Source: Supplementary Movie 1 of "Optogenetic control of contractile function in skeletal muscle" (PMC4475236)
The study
The authors use transgenic mice expressing the light-gated cation channel Channelrhodopsin-2 (H134R variant, fused to EYFP, under the chicken-β-actin promoter) and test what blue light does to skeletal muscle, from single fibres to whole muscles and explanted larynges.

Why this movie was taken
It belongs to the first tests, on single fibres. The elongated cell is a fibre from the flexor digitorum brevis, a muscle of the mouse foot, freed with collagenase, plated on laminin-coated glass and kept in Tyrode solution. Isolated fibres carry no neuromuscular synapses, so nerve input is excluded. The text describes short flashes of 470 nm light (1 ms, 8 mW per square mm) given through a 20x objective. The view is a single greyscale panel that looks like transmitted light; no fluorescent marker is displayed. The other cells and debris are not identified in the paper. The camera recorded at 60 frames per second; the playback speed of this file and the flash times are not stated. No clock or scale bar is visible in the first and last frames.

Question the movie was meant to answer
Does the isolated fibre change its shape, length or position during the recording, and if so, when and how?

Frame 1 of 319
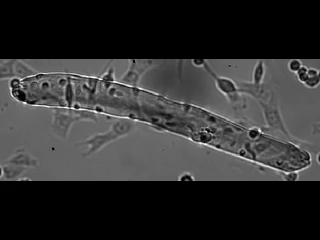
A single skeletal muscle fibre lies at rest: one long multinucleate cell, packed with myofibrils and normally driven by a motor nerve. Collagenase has removed it from its tendons and nerve endings, so any excitation must start in its own membrane. From other work, Channelrhodopsin-2 in the sarcolemma should open in blue light and let in cations, mainly sodium and protons. If the depolarisation reaches threshold, voltage-gated sodium channels fire an action potential that spreads along the fibre and into the T-tubules. There Cav1.1 senses the voltage and opens RyR1, the sarcoplasmic reticulum releases calcium, and troponin lets myosin pull on actin. SERCA then pumps the calcium back and the fibre relaxes. The experiment asks whether a 1 ms flash can start this chain and produce a twitch.

The fibre looks intact and relaxed: it is long and gently curved, with a continuous smooth outline and blunt ends, not the short clotted mass of a fibre hypercontracted by calcium overload. Sarcomere striations are not resolved, so length must be judged from the ends and surface landmarks. The thin spread cells around it are probably fibroblasts or myogenic cells carried over from the dissociation; they offer stationary references. One frame cannot show whether the fibre is excitable.

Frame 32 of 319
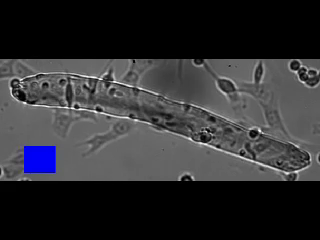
The fibre stays electrically and mechanically quiet up to the moment a stimulus marker appears. Both ends and the landmarks on its surface keep their positions relative to the neighbouring cells, so it neither shortens nor drifts. This is a useful baseline: expressing Channelrhodopsin-2 does not make this fibre twitch by itself over this stretch, nor does the imaging light. Probably the channel stays mostly closed without blue light, while potassium and ClC-1 chloride conductances hold the membrane well below threshold.

The square that now appears in the background is an added graphic, most likely marking the 470 nm flash. The fibre has not visibly shortened in this frame. That does not yet argue against excitation: channel opening, the action potential and calcium release each take about a millisecond to a few milliseconds, and force follows later, whereas one camera frame lasts about 17 ms. The frame may therefore precede the first measurable shortening.

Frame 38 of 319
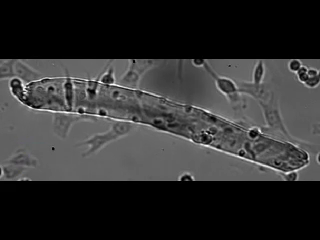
The fibre twitches once: it contracts rapidly and has nearly relaxed by the current frame. Shortening begins one frame after the marker appears and peaks about a frame later at roughly 15% of resting length. After a brief plateau, both ends move back out, quickly at first and then slowly, leaving the fibre a few per cent short. At 60 recorded frames per second, with none dropped, the peak comes about 30 ms after the marker.

Surface landmarks travel farther the closer they lie to the more mobile end, so sarcomeres probably shorten along much of the fibre, as expected from a propagated action potential. The neighbouring cells stay put, excluding stage movement. That end pulls away from two round bodies, which are therefore not part of it; the other end moves less, probably because of firmer adhesion nearby.

Relaxation fits calcium removal by SERCA, with titin and substrate attachments probably restoring length. One twitch cannot exclude a coincidental spontaneous contraction.

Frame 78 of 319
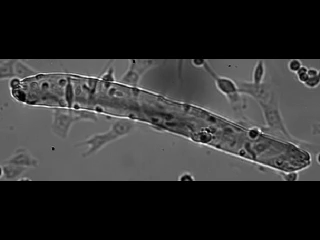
The fibre finishes relaxing and then keeps a steady length, so the single twitch leaves no lasting contracture. The mobile end returns to the round bodies most of the way by frame 45, with a last small advance by about frame 51; the other end also settles. If no frames were dropped, this recovery of length takes roughly 0.2 s.

The fibre is not yet quite at rest, however. The mobile portion, still displaced toward the fibre's concave side by about 6% of its width at frame 51, creeps slowly back sideways until it is within 1% by frame 78. Length is constant meanwhile, so active cross-bridges are an unlikely cause; viscous drag and stretched surface attachments probably set this slow recoil. The absence of another twitch is consistent with Channelrhodopsin-2 closing within tens of milliseconds, as known from other work, and the membrane repolarising.

A spindle-shaped cell crossing the fibre stays fixed while a landmark beside it slides past. It probably lies on the glass beneath, so the fibre seems only weakly anchored there, which lets it shorten freely.

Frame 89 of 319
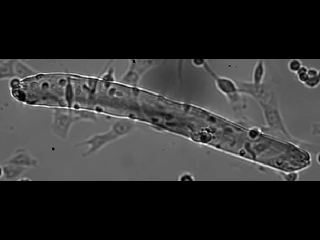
The fibre stays relaxed: its length is constant, the last trace of sideways creep in the mobile portion fades within the first few frames, and no stimulus marker reappears. If no frames were dropped, this adds about 0.2 s of rest, so length has now been steady for over 0.6 s and nearly 1 s has passed since the marker. The fibre lies almost exactly where it did before it twitched.

This steady length suggests that cytosolic calcium has remained below the level that activates troponin, although calcium and voltage are not measured here. From other work, the sodium channels of a repolarised fibre recover from inactivation within milliseconds, and SERCA refills most of the calcium store soon after a single twitch. The fibre is therefore probably ready to respond again, but only another stimulus can test that. The quiet also makes frequent spontaneous twitching less likely as an explanation for the earlier contraction, without excluding a rare coincidence.

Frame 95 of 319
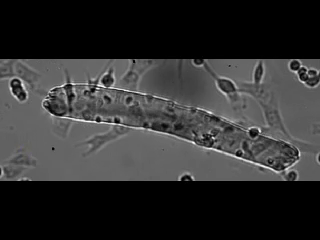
The fibre twitches a second time and is now held at peak shortening. The stimulus marker returns by frame 92 with the fibre still at full length. One frame later both ends are pulling inward, the mobile end fast enough to blur, and by frame 94 the fibre is about 15% shorter. It has barely moved since, so cross-bridge pull is probably balanced for the moment by elastic load and attachments, before calcium removal lets it relax.

This twitch repeats the first in delay and extent, about 60 frames (1 s) after it. That makes a coincidental spontaneous contraction unlikely and supports light as the trigger, with no nerve needed. The similar amplitude fits an all-or-none action potential releasing much the same amount of calcium, and supports the earlier guess that sodium channels and calcium stores had recovered. Graded Channelrhodopsin-2 depolarisation without a spike remains possible, since voltage is not measured. The marker spans three frames, about 50 ms, so it does not show the true length of a 1 ms flash.

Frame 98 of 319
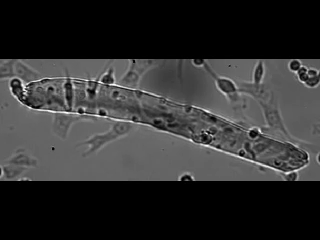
The fibre relaxes from its second twitch: over about two frames (roughly 33 ms) it regains about two-thirds of the lost length, then slows abruptly. Both ends move outward together, and by the current frame the mobile end is back beside the round bodies, leaving the fibre only a few per cent short.

Such an early, fast return suggests that the calcium signal is brief. In other work, mouse foot fibres of this type are mostly fast-twitch, and parvalbumin helps SERCA by binding calcium during relaxation. Both probably let cross-bridges detach here, while elastic elements push the unloaded fibre back out. The fibre reaches a similar stage about six frames after the marker in both twitches, so it shows no sign of slowed relaxation after one earlier response.

Surface landmarks again slide past the fixed spindle-shaped cell, supporting the idea that it lies on the glass. The ridged mobile end may retain folds of its former tendon junction.

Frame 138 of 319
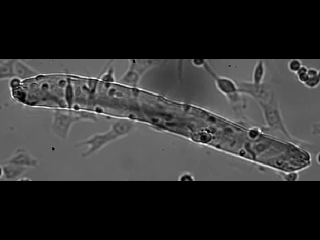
The fibre completes its second relaxation, recovering the last few per cent of its length with no tendon or opposing muscle to pull it out. The mobile end covers most of this distance by frame 105 and settles lengthwise by about frame 111. A round landmark on the fibre that had overlapped the spindle-shaped cell comes clear of it, while that cell stays in place.

In length, the tail follows the same schedule as after the first twitch: mostly finished about 13 frames after the marker and complete after about 19. In other work, calcium in mouse foot fibres decays after one action potential with time constants near 2 and 25 ms (PMC4295894). A tail of about 0.2 s outlasts that, so waning elastic recoil and drag probably dominate it, though residual calcium could contribute.

The sideways recoil is less complete this time. The mobile portion still creeps back through the rest period, and by frame 138 it remains about 3% of the fibre's width toward the concave side, against under 1% at the same stage before. Its attachments to the glass have probably begun to slip or resettle. The fibre shows no lasting shortening, which argues against calcium overload or contractile damage, and no further contraction appears without a marker.

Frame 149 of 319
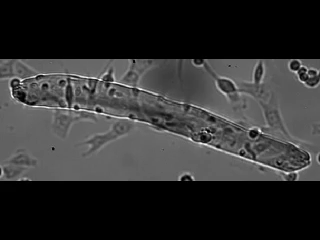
The fibre stays relaxed: both ends keep their distance from each other, the spindle-shaped cell stays put, and no stimulus marker appears. The sideways creep of the mobile portion has almost stopped, leaving it about 3% of the fibre's width from its original place. If no frames were dropped, this adds about 0.2 s of rest, and about 0.95 s has passed since the second marker. The offset is therefore no longer recoiling noticeably, unlike the full return after the first twitch.

As after the first twitch, this rest shows no delayed contraction. Any inward current left as Channelrhodopsin-2 closes is therefore too small to evoke another visible twitch, and calcium has probably stayed below the contractile threshold, although neither is measured. In other work, the H134R variant closes more slowly than the native channel but still within tens of milliseconds, far less than this pause. The earlier markers came about 60 frames apart, so if the stimulation is regular, another is due within a few frames. A third twitch of similar delay and size would further strengthen the link to light.

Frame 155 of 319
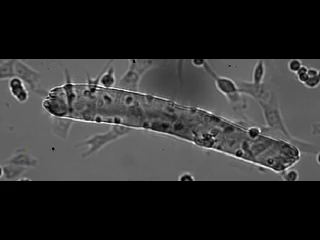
The fibre twitches a third time, as the regular spacing predicted, and is now held at peak shortening. The marker is back by frame 152, about 60 frames after the second, while the fibre is still at full length. The mobile end blurs inward in the next frame, and by frame 154 the fibre is again about 15% shorter, with almost no change since. Three marker-locked responses at about 1 Hz make coincidence very unlikely, and the unchanged amplitude shows no visible fatigue or potentiation at this rate.

Landmarks on either side move toward a nearly stationary zone just beyond the granular cluster, roughly 70% of the way from the mobile end; the cluster itself shifts slightly toward it. Adhesion there probably anchors the fibre, so the longer free portion carries its end farther. Both ends start moving within the same frame. A propagated action potential would look this synchronous at 60 frames per second, but so would Channelrhodopsin-2 depolarising the whole illuminated membrane directly, so the spread of shortening noted earlier cannot by itself prove propagation.

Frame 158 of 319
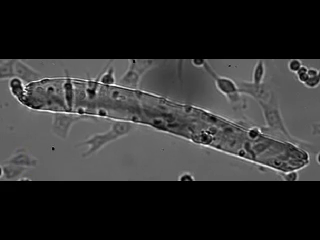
The fibre relaxes from its third twitch on the same schedule as the first two: within six frames (about 0.1 s) of the marker it is again only a few per cent short. More than four-fifths of this return falls in the first two frames after the plateau, then the fibre slows sharply. Calcium release and removal therefore show no visible run-down across three responses a second apart, consistent with SERCA, probably helped by parvalbumin, resetting the cytosol each time.

The mobile end slows just as it reaches the round bodies, but contact there cannot be the whole explanation, because the opposite end slows in the same frame. Waning elastic recoil or remaining cross-bridges probably act along the whole fibre. The zone just beyond the granular cluster stays almost fixed while both ends move away from it, and the cluster moves slightly back with the mobile side, supporting an anchorage at that zone. The ridges at the mobile end persist as it relengthens, so they are not simply creases made by shortening.

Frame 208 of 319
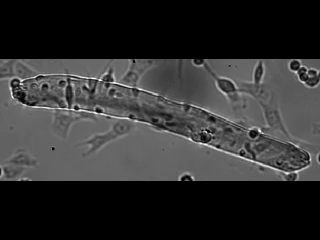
The fibre completes its third relaxation and regains, to within about 0.2%, the length it had before the marker. The mobile end recovers nearly all of the remaining few per cent by frame 166, about 14 frames after the marker, and settles lengthwise by about frame 175. The tail in length has now kept the same schedule three times, so incomplete calcium clearance does not visibly build up.

The mobile portion's position does change. It swings back sideways as well as outward, but it stops by about frame 194 roughly 5% of the fibre's width from its first resting place, compared with 3% after the second twitch and almost none after the first. Elastic recoil probably swings a curved, weakly held fibre about its anchorage, while its weak attachments slip or resettle a little with each pull. The mobile end comes to overlap the lower round body, further weakening the idea that contact simply stops it; that body probably lies at another depth or gives way.

No marker or extra twitch appears. At the established spacing, another stimulus is due around frame 212.

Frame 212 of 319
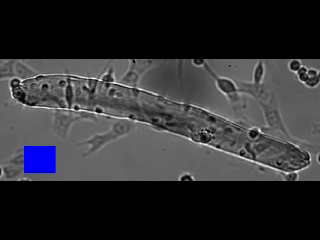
The fibre is still at full resting length as the fourth stimulus marker appears, 60 frames after the third. Both ends, the granular cluster and the other surface landmarks hold their positions against the neighbouring cells through frames 208, 210 and 212. Length has been steady for about 0.6 s, and even the slow sideways creep of the mobile portion ended about 0.3 s ago, so no shortening precedes the marker. That order, now seen at all four markers, fits a fibre that waits for an external trigger rather than one following its own rhythm.

If the flash falls within this frame, Channelrhodopsin-2 current, the action potential and calcium release may already be under way, without enough cross-bridge force yet to move the ends. Equally, the flash may come late in the frame or slightly after the added graphic, so the true delay cannot be resolved below about 17 ms. If the response repeats, inward movement should start in the next frame.

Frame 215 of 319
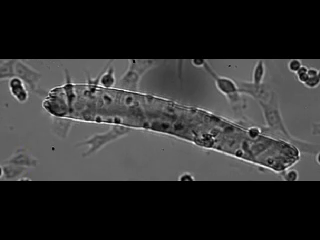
The fibre twitches a fourth time and is now held at peak shortening. Inward movement starts in the frame after the marker appears, as predicted. The mobile end, blurred by its speed, covers about half its path in that frame and the rest in the next. The fibre is then about 15% shorter and hardly changes, while the neighbouring cells and the spindle-shaped cell stay in place. Response size and delay have now held across four stimuli about 1 s apart, so excitation and calcium release show no visible run-down.

Losing 15% of length in roughly 30 ms means a mean speed of about 4–5 fibre lengths per second, which fits fast cross-bridge cycling against little load. In other work, slack mouse foot fibres have sarcomeres of about 2 µm. A 15% shortening would bring thick filaments close to the Z-discs, so rising internal resistance probably helps set this plateau and stores recoil for relengthening. Sarcomeres are not resolved, so this remains a guess.

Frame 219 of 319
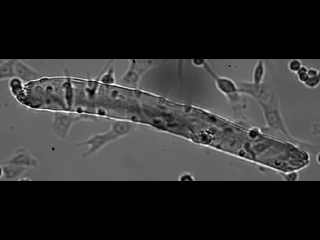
The fibre relaxes from its fourth twitch almost evenly along its length. Segments between surface landmarks each regain roughly 12–18% from their contracted length, on both sides of the nearly stationary zone just beyond the granular cluster. Had only one region been activated, the rest would have been stretched passively during contraction and shortened now, but no segment does so at this resolution. Calcium release and cross-bridge shortening were therefore probably close to uniform. A propagated action potential would explain that, but so would direct Channelrhodopsin-2 depolarisation of the whole illuminated membrane.

The time course repeats the earlier relaxations: about two-thirds of the lost length returns in two frames (roughly 33 ms), then progressively smaller steps leave the fibre 2–3% short, seven frames after the marker. The abrupt slowing appears in the landmarks as well as the ends, which supports waning recoil or remaining cross-bridges along the fibre over a local obstacle. Relaxation still shows no run-down after four responses.

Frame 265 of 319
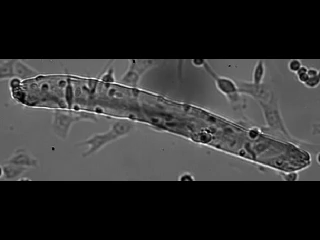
The fibre completes its fourth relaxation and returns to rest, recovering the last few per cent of its length. The mobile end has covered nearly all of this by frame 227, 15 frames after the marker, and has settled lengthwise by frame 234, again overlapping the lower round body. The round landmark on the fibre comes clear of the fixed spindle-shaped cell, as it did after the second twitch.

Sideways, the free portion again swings back only part of the way. It creeps until about frame 250 and stops about 5% of the fibre's width toward the concave side of its first resting place, only slightly farther out than after the third twitch. The offset has thus grown in shrinking steps. Attachments that partly recoil and partly slip, then resettle in a new position, would explain this; a rolling or rearranged contact at the mobile end could contribute. The absence of lasting shortening suggests that each calcium load is cleared and that ATP, probably buffered by phosphocreatine, still suffices to detach cross-bridges and drive SERCA. Neither is measured here.

No marker or extra contraction appears, so the fibre again shows no rhythm of its own. At the established spacing, the next stimulus is due around frame 272.

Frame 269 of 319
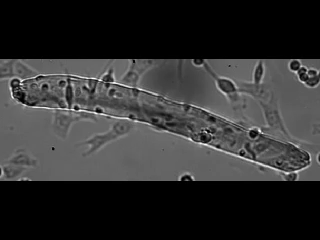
The fibre stays at rest: both ends, the granular cluster, the surface landmarks and the spindle-shaped cell hold the same relative positions over these four frame steps (about 0.07 s), and no stimulus marker appears. Its length has now been steady for nearly 0.6 s and the mobile portion's sideways creep ended about 0.3 s ago, with about 0.95 s passed since the fourth marker.

The fibre therefore does not contract ahead of the stimulus it is due in about three frames. A pacemaker-like rhythm, or slow calcium leak from the sarcoplasmic reticulum after four releases, might have shown as early twitching, local ripples or creeping shortening, and none is visible. Resting calcium has probably stayed below the level that activates troponin, although changes too small to move the fibre would be missed. A fifth twitch of the usual delay and size would extend the evidence that release and reuptake keep pace at about 1 Hz.

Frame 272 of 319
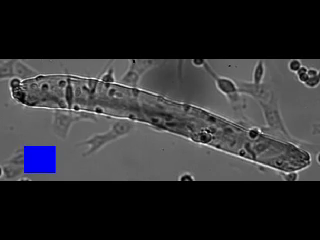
The fibre is still relaxed at full resting length when the fifth stimulus marker appears, exactly 60 frames after the fourth. Both ends, the granular cluster and the surface landmarks hold their positions through frame 272, so no contraction anticipates the marker. Each of the five stimuli has therefore met the fibre at nearly the same length, within a few tenths of a per cent. The mobile portion now starts about 5% of the fibre's width to one side of its first position, too little to prevent comparison of the twitches.

Channelrhodopsin-2 current and calcium release may already be starting, but no movement shows it yet. In other work, H134R channels partly inactivate in light, and recovery is still incomplete after 3 s in the dark (PMC3772068). A 1 ms flash probably desensitises few channels, and an all-or-none action potential would hide a modest loss of current as long as threshold is reached. A directly graded depolarisation should be more sensitive to such loss. Another 15% shortening beginning in the next frame would thus fit a spike triggered with some safety margin, without proving it.

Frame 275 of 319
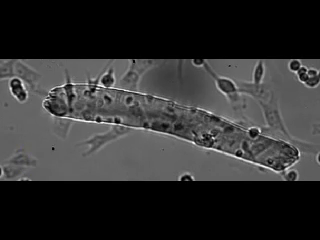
The fibre twitches a fifth time and is now held at peak shortening. Both ends start inward in the frame after the marker appears, the mobile end blurring through about half its path. By the next frame the fibre is again about 15% shorter, and it then hardly changes. Neighbouring cells stay in place, and the granular cluster shifts only slightly toward the fixed zone beyond it.

Five responses of matching delay and size, one per marker, make light the most likely trigger. The steady amplitude shows that any Channelrhodopsin-2 desensitisation at 1 Hz is too small to weaken contraction. That fits an all-or-none action potential reached with some safety margin, although a graded depolarisation with little desensitisation, or one strong enough to saturate calcium release, would look the same.

The mobile portion of the fibre is also about 7–10% wider than at rest, as in the earlier twitches. That matches the roughly 8% expected if myofibrils shorten by 15% at constant volume, although slight rolling of the fibre could contribute.

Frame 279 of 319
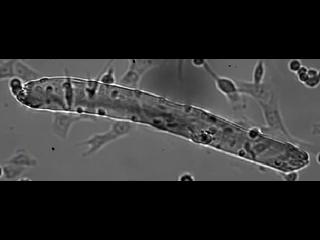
The fibre relaxes from its fifth twitch as promptly as from the earlier ones. It regains about two-thirds of the lost length in two frames (roughly 33 ms), then slows sharply and is 2–3% short seven frames after the marker. Calcium removal and cross-bridge detachment therefore show no visible run-down over five responses, as SERCA and parvalbumin would allow.

Even its fastest relengthening, about 3 fibre lengths per second, is slower than the preceding shortening. Elastic recoil probably works alone here, against viscous drag and cross-bridges still letting go, whereas active myosin drives shortening.

The mobile portion also slims by roughly 4–9% as it lengthens. That supports the constant-volume reading of its widening at peak, although reversible rolling could mimic it.

Landmarks again move apart from the point slightly beyond the granular cluster, toward the less mobile end, so the main anchorage probably still lies there.

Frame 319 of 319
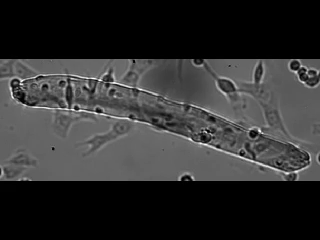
The fibre completes its fifth relaxation and ends the movie at rest, within about 0.2% of its original length. Most of the last few per cent returns by frame 286 and nearly all by about frame 292, as the round landmark again clears the fixed spindle-shaped cell. The mobile portion keeps creeping back sideways until about frame 310, then stops about 5% of the fibre's width from its first position, as after the fourth twitch. No new marker or contraction appears. The tail in length kept nearly the same schedule through five twitches, so calcium clearance and ATP supply probably coped at 1 Hz, though neither is measured; the attachments to the glass held the fibre without returning it exactly to its starting place.

The fibre thus shortened about 15% five times, each time starting within about one frame of a marker and mostly relaxing within 0.12 s, with no lasting shortening. With nerve input excluded, light opening Channelrhodopsin-2 in the fibre's own membrane is the most likely cause. A channel-negative fibre under the same flashes would test that, and blocking sodium channels would show whether an action potential is required; this movie shows neither.

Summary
This isolated muscle fibre works as a self-contained contractile cell. Without a nerve, excitation must begin in its own membrane. From other work, blue light opens Channelrhodopsin-2, and depolarisation, probably through an action potential, makes Cav1.1 open RyR1. Released calcium lets myosin pull on actin until SERCA removes it.

At 60 frames per second, with none dropped, the fibre rested for about 0.5 s, then twitched five times. Each twitch followed a stimulus marker, at about 0.5, 1.5, 2.5, 3.5 and 4.5 s. Shortening began within about one frame and reached roughly 15% after about 30 ms. After a brief plateau, the fibre regained most of its length by about 0.12 s, then crept back to resting length by about 0.3 s. Its mobile portion kept creeping sideways for longer, about 0.6–0.8 s after each marker. Calcium handling and contraction kept pace at 1 Hz, with no visible fatigue or contracture. Voltage and calcium were not measured.

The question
Yes. The fibre shortens by about 15% five times and regains its original length, within about 0.2%. Its position changes slightly: the mobile portion returns fully after the first twitch but then comes to rest about 3%, 5%, 5% and 5% of the fibre's width to its concave side, while neighbouring cells stay fixed. The markers appear at frames 32, 92, 152, 212 and 272 and last three frames each, with peaks about two frames later and plateaus still visible at 95, 155, 215 and 275. Frames 158 and 279 show relaxation; frames 265 and 319 match frame 1 in length, but not quite in the mobile portion's position.

The movie answers when and how the fibre moves clearly, within 17 ms and if the recording rate holds. It answers the cause only partly: marker-locked timing strongly supports light, but there is no channel-negative fibre and no voltage record.

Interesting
Relaxation has two phases in length: about two-thirds of lost length returns in two frames, then a tail lasts about 0.2 s. In other work, calcium in mouse foot fibres decays after one action potential with time constants near 2 and 25 ms (PMC4295894). The tail outlasts this, so waning elastic recoil and drag are likely, though residual calcium is not excluded. Fast calcium imaging, with and without slowing SERCA, would separate these.

The fibre contracts about a nearly fixed zone just beyond the granular cluster, and its free portion swings sideways and only partly back, with an offset that builds in shrinking steps. Anchorage at that zone is likely; elsewhere, weak attachments probably recoil in part and slip in part. Imaging adhesion proteins, or varying the laminin, would test this.

Segments shorten nearly uniformly, by 13–16%, and twitch size stays constant. This could reflect a propagated, all-or-none action potential, but direct depolarisation of the whole illuminated membrane remains possible in this fibre. In another Channelrhodopsin-2 mouse, tetrodotoxin cut light-evoked force in soleus muscle by 97% (PMC4633712), which favours the action potential. Lighting one end, grading light intensity, and adding tetrodotoxin here (with high-speed voltage imaging) would distinguish them.

